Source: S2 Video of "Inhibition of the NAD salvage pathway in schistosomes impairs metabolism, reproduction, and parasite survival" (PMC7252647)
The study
The authors ask how the parasitic flatworms Schistosoma mansoni and S. japonicum maintain their NAD supply. They use drugs, including FK866, a known inhibitor of the mammalian NAD salvage enzyme NAMPT, and add back NAD precursors, testing worms in culture and in infected mice.

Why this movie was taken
It is one of four matched videos of adult female S. mansoni (vehicle, FK866, FK866 + Trp, FK866 + NMN) that accompany the motility and survival measurements. This one is the FK866 condition: worms recovered from infected mice, 4-5 per well in 200 µl medium, filmed on day 7 of culture with 250 nM FK866, medium and drug refreshed every 48 h. It is transmitted-light footage with no stain or fluorescent marker, recorded with an iPhone 7 attached to an inverted microscope (10x magnification); the round bright area is the microscope field. There is a single panel, with no clock or scale bar; frame interval and scale are not stated. Brightness and field differ between the first and last frames; the paper does not explain this.

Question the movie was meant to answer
What are the movement and appearance of adult female worms after 7 days in FK866?

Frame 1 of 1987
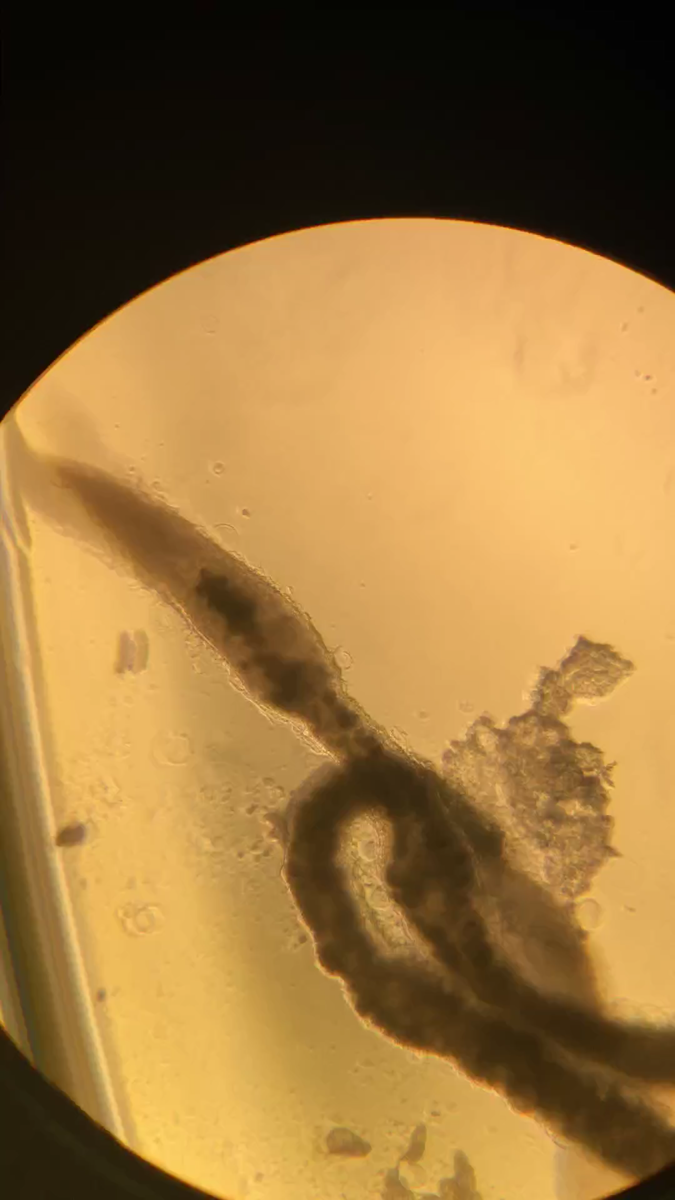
These are adult female schistosomes, slender blood flukes covered by a living syncytium, the tegument, which absorbs nutrients and shields the worm from its host. Circular and longitudinal muscles beneath it normally keep the body stretching, shortening and bending. The gut digests red blood cells and stores the haem as dark haemozoin, while vitelline tissue that supplies the eggs packs much of the posterior body. Muscle, tegument and egg production all need ATP, and NAD carries electrons for the glycolysis and respiration that make it. In mammalian cells FK866 blocks NAMPT, which recycles nicotinamide into NAD; the experiment asks whether worms depend on a similar salvage step, and seven days gives existing NAD time to run down.

The worms still hold their overall body form: dark, dense trunks loop over one another, and in the paler tapered region irregular dark masses, probably haemozoin in the gut, end well short of the tip. The surface looks less healthy, with a rough, frayed margin and small round vesicles along it. This fits tegument blebbing or shedding, although stuck culture debris could look similar. The granular clump beside the worms may be shed or regurgitated material. Whether the muscles still contract cannot be judged from one frame.

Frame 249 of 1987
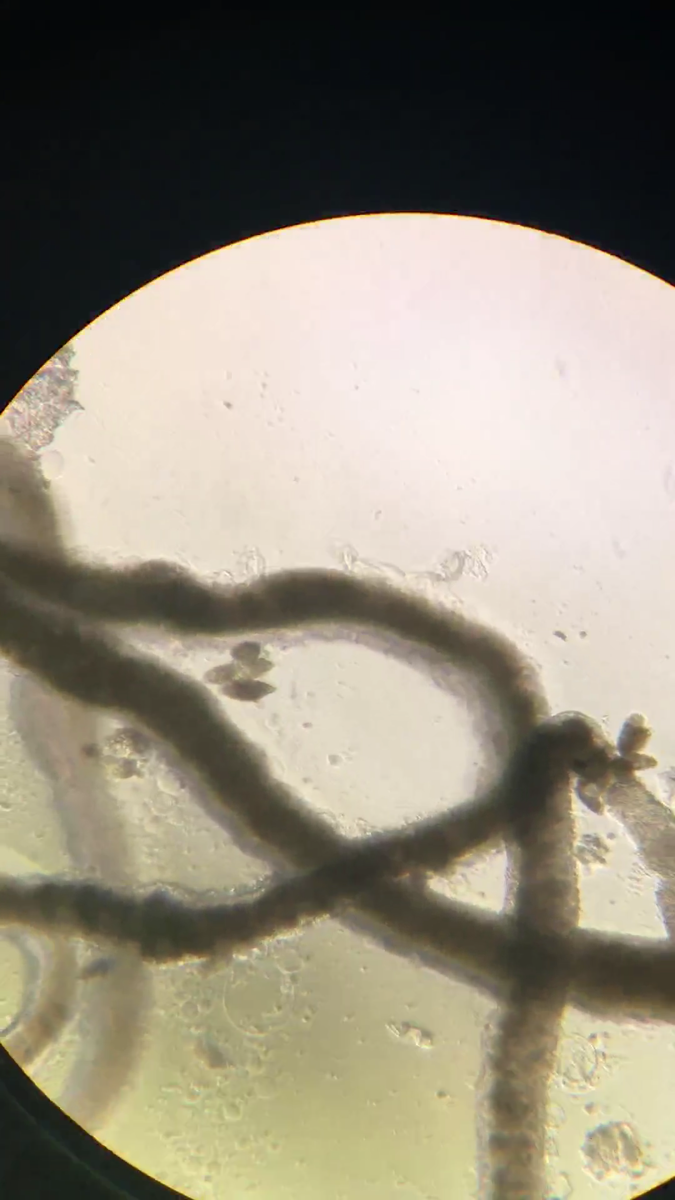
The females' body-wall muscles show no contraction over this interval. While the view is held still at first, the tight loop keeps its curvature and width. As the observer then moves along the well, the trunks keep the same bends and crossings relative to the clump and smaller particles, so the whole change of position comes from moving the field, not crawling. A healthy schistosome normally sends waves of shortening and bending along its body. This stillness fits muscle that lacks ATP after NAD has run down, but failed nerve signalling or death would look the same, and a brief twitch could be missed.

The bodies have not collapsed or broken up: long, opaque trunks remain, probably still packed with vitelline tissue and gut pigment. Small clusters of dark ovals lie near them, plausibly eggs laid earlier in culture, although no lateral spine is clear enough to confirm this. If they are eggs, some reproduction happened before movement was lost.

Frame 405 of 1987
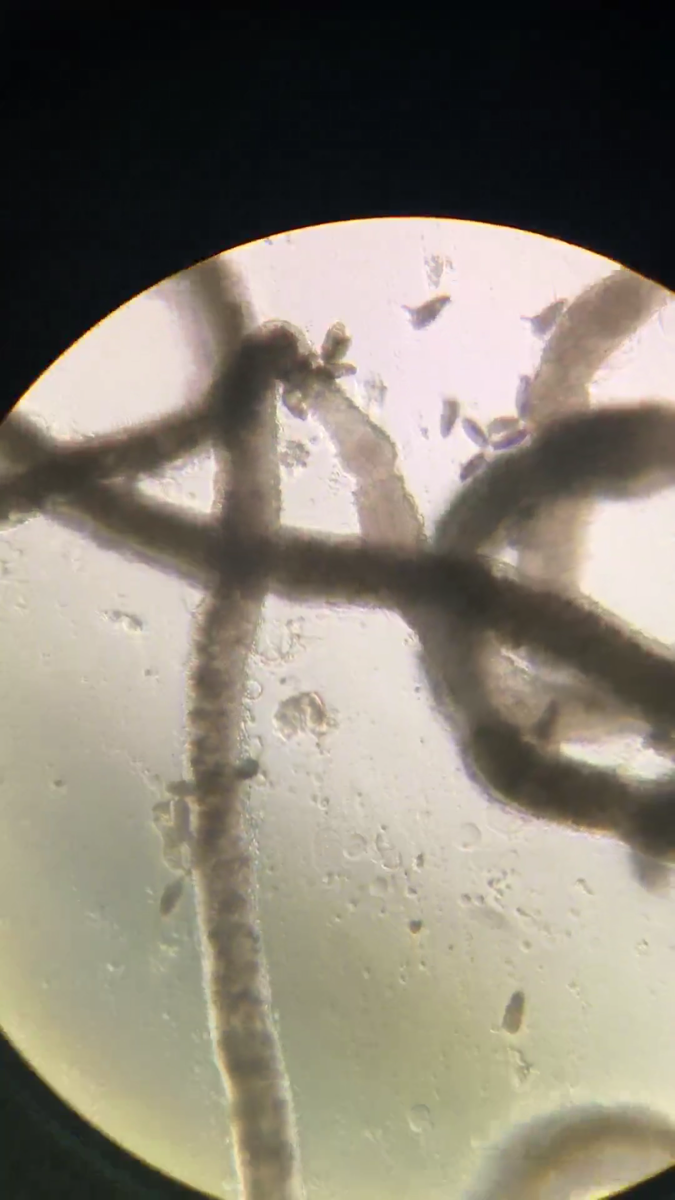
The females remain motionless as more of the group comes into view. The crossings, the sharp bend and the eggs clinging beside it keep the same arrangement while the observer moves along the well, so no trunk is crawling or visibly bending. Stillness now covers several lengths of body, which weakens the idea that one worm was merely resting. Paralysis from energy failure is still a guess, and death is not excluded.

The scattered ovals now look more convincingly like schistosome eggs: several have smooth, shell-like outlines, and one bears a pointed side projection consistent with the *S. mansoni* lateral spine. The females therefore probably laid eggs before movement failed, although nothing shows when.

One pale stretch has a ragged edge and fixed narrowings, with little dark content. It may be a naturally pigment-poor region, or tissue that has lost gut contents or vitelline cells. The neighbouring long trunk still carries patchy dark material, so any loss is uneven.

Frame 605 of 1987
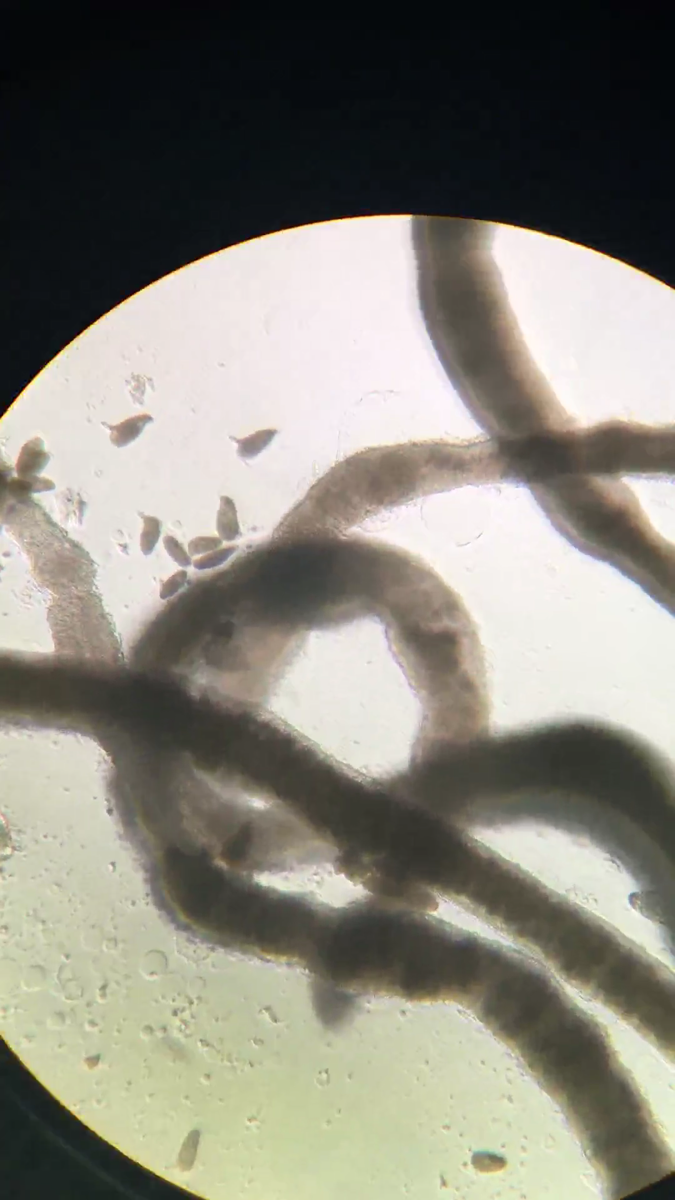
One female's body wall contracts here, while her neighbours stay inactive. The pale limb beside the egg cluster keeps its arch at first, then swings down toward the round loop, dropping its far part by about one body width between frames 533 and 573. The dark trunk crossing it pivots at the same time. The eggs and the round loop keep their spacing while the observer moves the well, so the movement belongs to this worm, although a pull from the trunk could be part of it. She therefore probably retains some ATP and nerve-muscle control, and death or complete paralysis no longer fits every worm in the group.

The gut of the still neighbour gives no such sign. In the paler part of the round loop, an irregular dark patch, probably haemozoin, keeps its shape and position once it comes into view. In active schistosomes, body and gut contractions push pigment back and forth, so this fits quiet gut muscle, although the watch is brief. Two eggs show a pointed projection, strengthening their identification as *S. mansoni*.

The other trunks remain dense and banded, so the tissue has not broken down. Their contrast with the pale limbs may be partly normal anatomy, as vitelline tissue fills mainly the posterior. Fine wisps along the moving limb's margins could be loosened tegument, or adhering debris.

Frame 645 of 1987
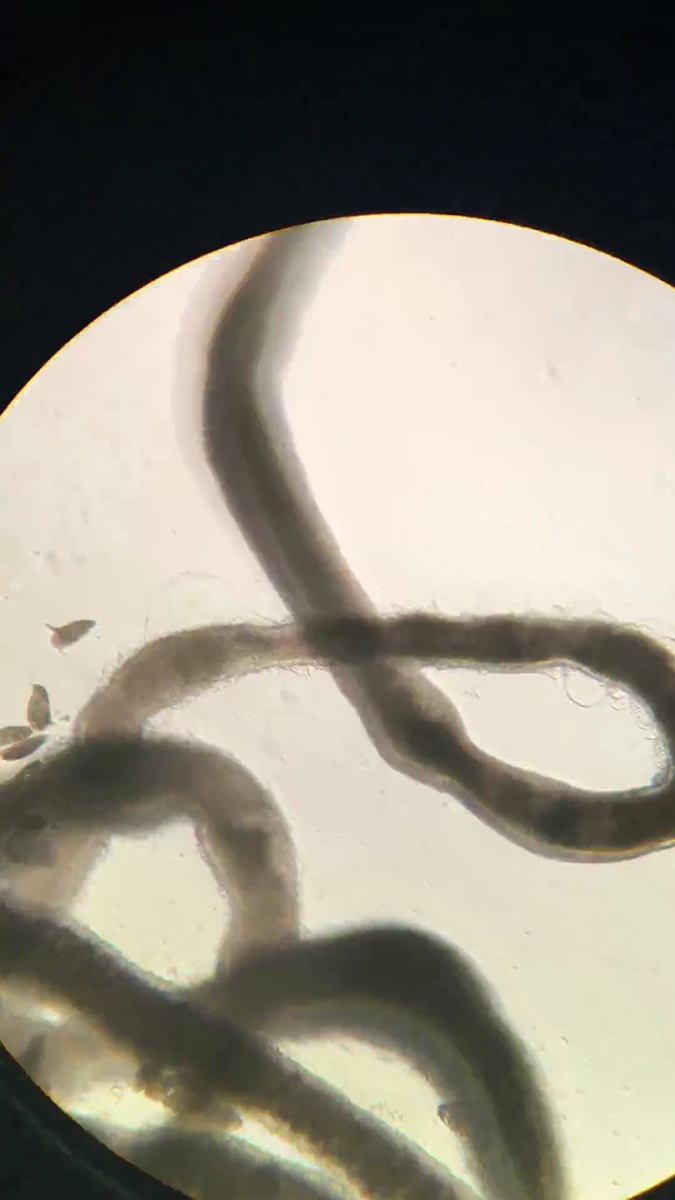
The female's surface shows clearer signs of damage here, while her muscles work only weakly. Along the inside of the newly revealed loop, thin-walled round vesicles sit against the body wall, and fine wisps fringe the same limb. They stay with the worm as the observer moves the well, which fits tegument blebbing and peeling better than passing debris, although stuck material is not ruled out. The other limb has a smoother, continuous margin, so the damage looks patchy.

The loop also joins the fringed pale limb to the darker trunk crossing it, so these are probably one worm. That strengthens the idea that their contrast is regional anatomy rather than one worm having lost more tissue.

Her pale limb lifts by roughly a third of a body width relative to the neighbour's arch, and her upper trunk sways one way and then slightly back. Both movements are small, but they differ from the shift shared by the well, so slow bending is more likely than stillness. The trunk width near the crossing barely changes, so this is bending without a contraction wave.

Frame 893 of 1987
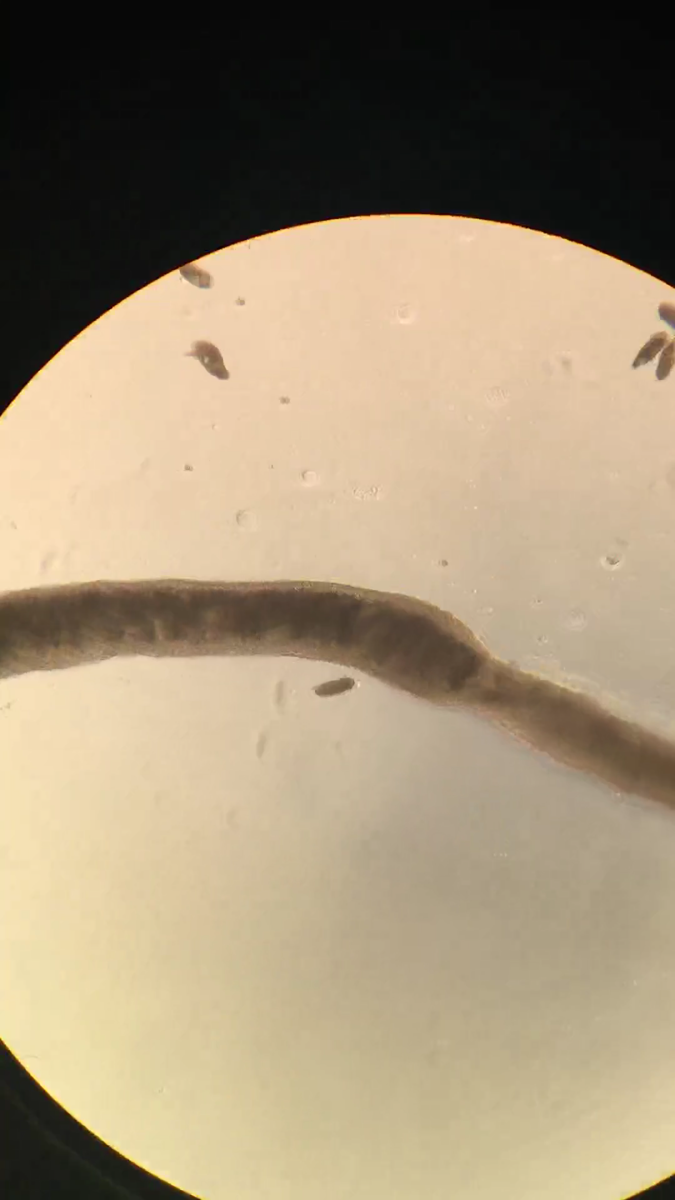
This female is clearly moving: a contraction travels along her body wall. Her loop lifts about two body widths away from the neighbour's arch and tilts, then her upper trunk swings from leaning to upright and on to a curve the other way. The observer holds the view during most of that swing and the neighbour stays put, so this is muscular bending rather than field movement. As the trunk turns, a thickened, darker stretch with a sharp shoulder forms just above the crossing. Its front then advances along the trunk by more than two body widths, and the body behind it is about a quarter to a third wider. A shoulder that keeps moving in one direction fits shortening by longitudinal muscle passed along the body, although a change in focus may exaggerate the thickening. She therefore keeps enough ATP and nerve-muscle control for a coordinated wave, even while her neighbour stays still.

The wisps and vesicles travel with the moving loop, strengthening the case for attached, damaged tegument.

Farther along, dense granular tissue ends at a waist and continues as a narrower, paler body. This may be one edge of the vitellarium, or a contraction excluding the contents. More spined eggs lie nearby.

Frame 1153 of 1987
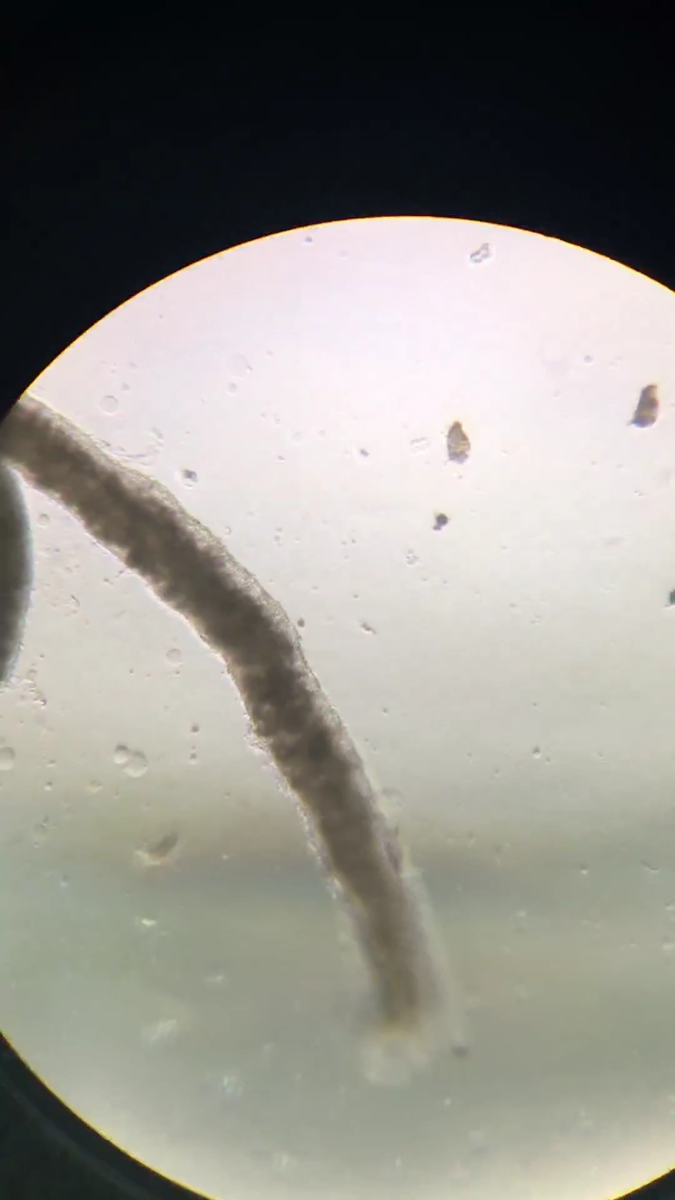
The first female is still active, and her free end makes a clear bend: the tapered tip swings across to point the opposite way. The surrounding eggs keep their spacing, so neither field movement nor stirred fluid explains this. Circular muscle works at the same time. The earlier waist relaxes, then a new narrowing appears closer to the tip and deepens by about a third, while the body just behind it widens. A constriction that disappears in one place and forms farther along is active contraction, not a fixed scar, although the dense-to-pale change in content may still mark an edge of the vitellarium. At least this worm retains the ATP and nerve-muscle control for bending and squeezing in sequence. Whether this end is head or tail is unclear, because no sucker resolves.

A second body end, probably another worm, lies nearly motionless against its neighbouring eggs. Its contents are clumped, its margin is lumpy and frayed, and pale lobes cap the blunt tip. These could be swollen or sloughing tegument, though an out-of-focus sucker or adhering material is possible, and the changed lighting exaggerates surface relief. Stillness here could mean deeper energy failure or simply rest, so motility on day 7 appears uneven.

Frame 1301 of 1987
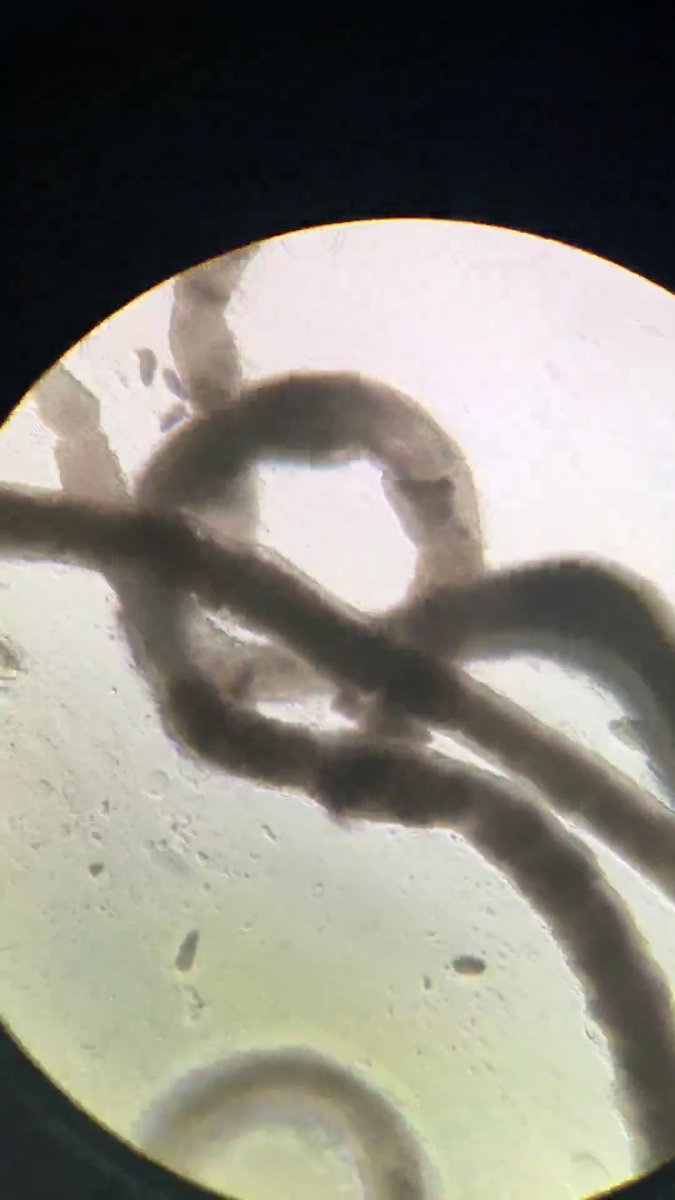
Over this stretch, most of the females show no muscle contraction. The worm with the pale lobed tip stays in place beside its eggs, and its body appears to run back as the straight trunk that crosses the round loop. Two dense curved trunks and a pale coil then come into view, all keeping their curves and their distances from loose eggs as the observer moves the well. Uneven NAD and ATP loss could explain why one worm bends while these do not, but so could pauses between rare movements.

The first female has moved while out of view. When the round loop and its egg cluster return, her pale limb stands steeply beside the eggs, where before it lay almost level, while the loop and crossing trunks around it keep their arrangement. Only her posture has changed, which again points to local muscle activity rather than drift.

The dark gut patch in the loop, probably haemozoin, lies in nearly the same place and shape as when last seen. Gut contents there have therefore barely moved, although movement and return between the two views cannot be excluded.

Tegument damage also reaches the dense trunks, where small rounded blebs and a ragged fringe follow the body wall. A crowd of dark ovals by the well edge may be more eggs, though blur prevents confirmation.

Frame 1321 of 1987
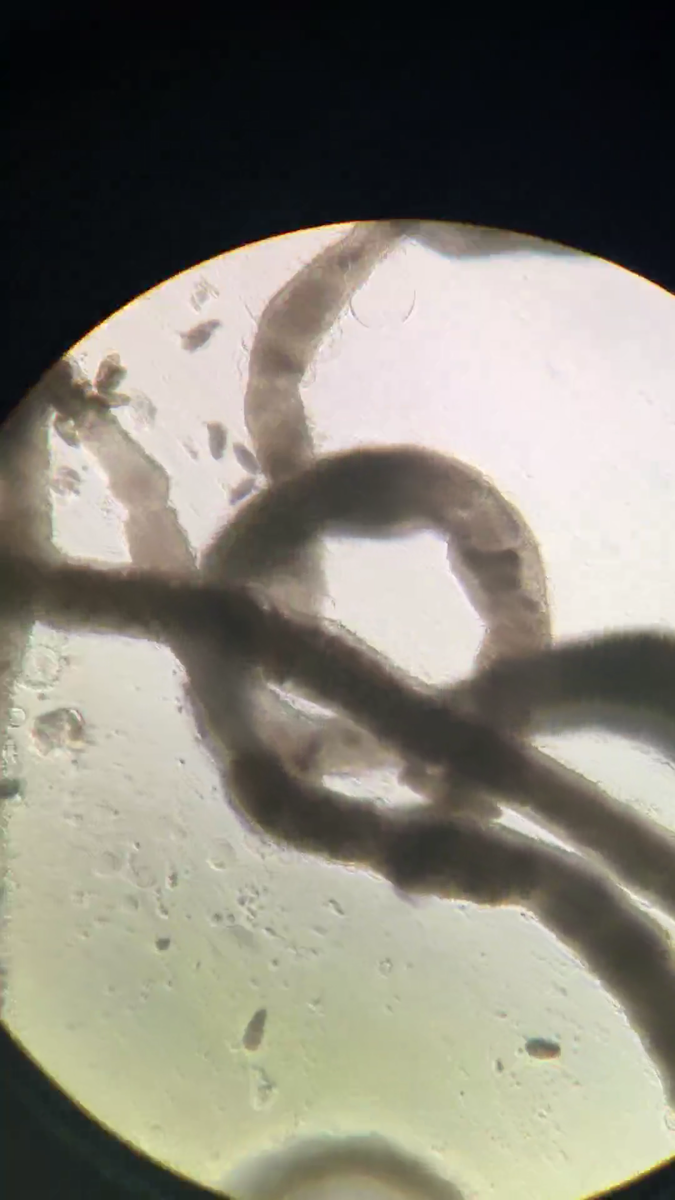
The females' body-wall muscles again produce no visible contraction: the loop, the trunks crossing it and the loose eggs all keep their spacing as the observer moves the well. The gut in this loop looks still too. The angular dark patch, probably haemozoin, keeps its shape and its place in the pale wall, so nothing is pushing it along. Low ATP in gut and body-wall muscle would explain both, but the interval is short, and the worm that bent earlier shows that pauses can separate movements.

That worm's pale limb, above the loop, comes more fully into view, with uneven dark bands inside, a scalloped margin and hair-like wisps, and a thin-walled round vesicle lies just beside it. This adds to the evidence for a fraying, blebbing tegument, though the vesicle may be free in the medium. Eggs cluster around the neighbouring pale limb, again pointing to laying at some earlier time.

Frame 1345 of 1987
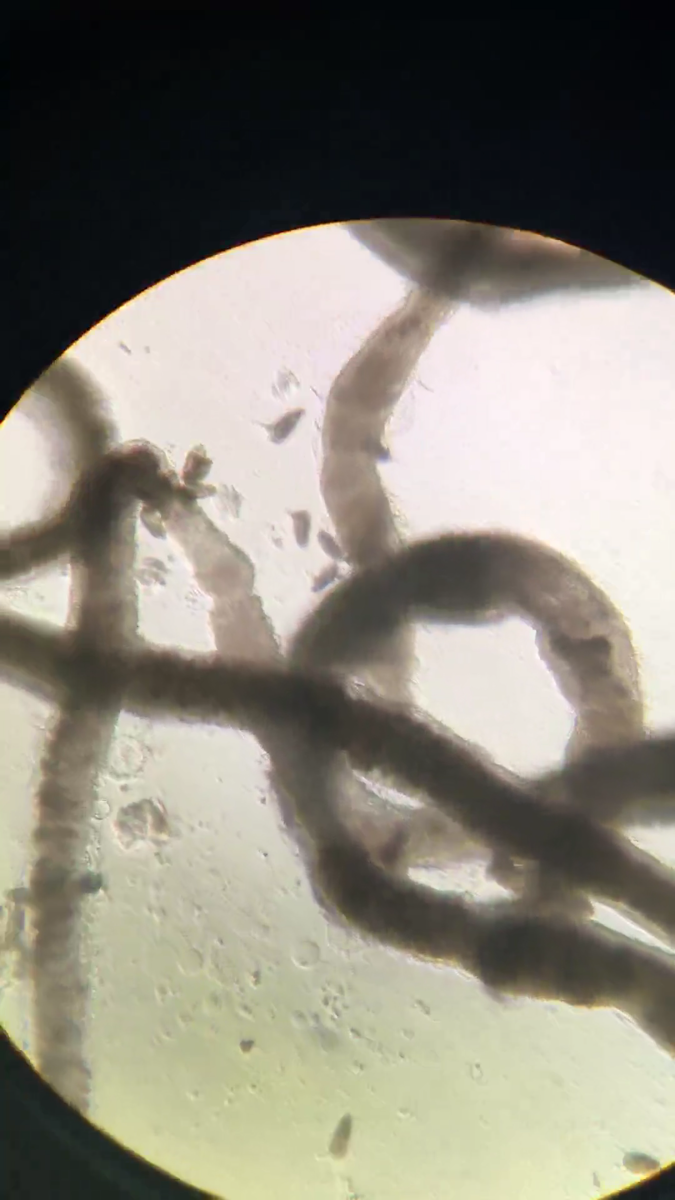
The first female's pale limb shows weak muscle activity: it swings a little toward the loose eggs, steepens and rolls. The roll is shown by a small dark knob that emerges on the limb's inner margin and then stands out in profile, which fits an attached structure turning into view, perhaps a sucker or an adhering egg. The eggs and loop shift together as the observer moves the well, but the limb's upper part and the blurred trunk above it do not. This limb belongs to the worm that bent earlier, so it extends the record of one active female and does not add another. A passive tug from the trunk above is possible, but the trunk is probably part of the same worm.

The dark gut patch stays fixed in the neighbouring loop, so gut stillness persists there. The thin-walled outline beside the limb thins to a faint arc, so it remains weak evidence for blebbing, with attachment unproven.

The trunk now back in view is banded crosswise, from vitelline lobules or wrinkled, contracted body wall, and eggs cling motionless at the neighbouring hairpin bend.

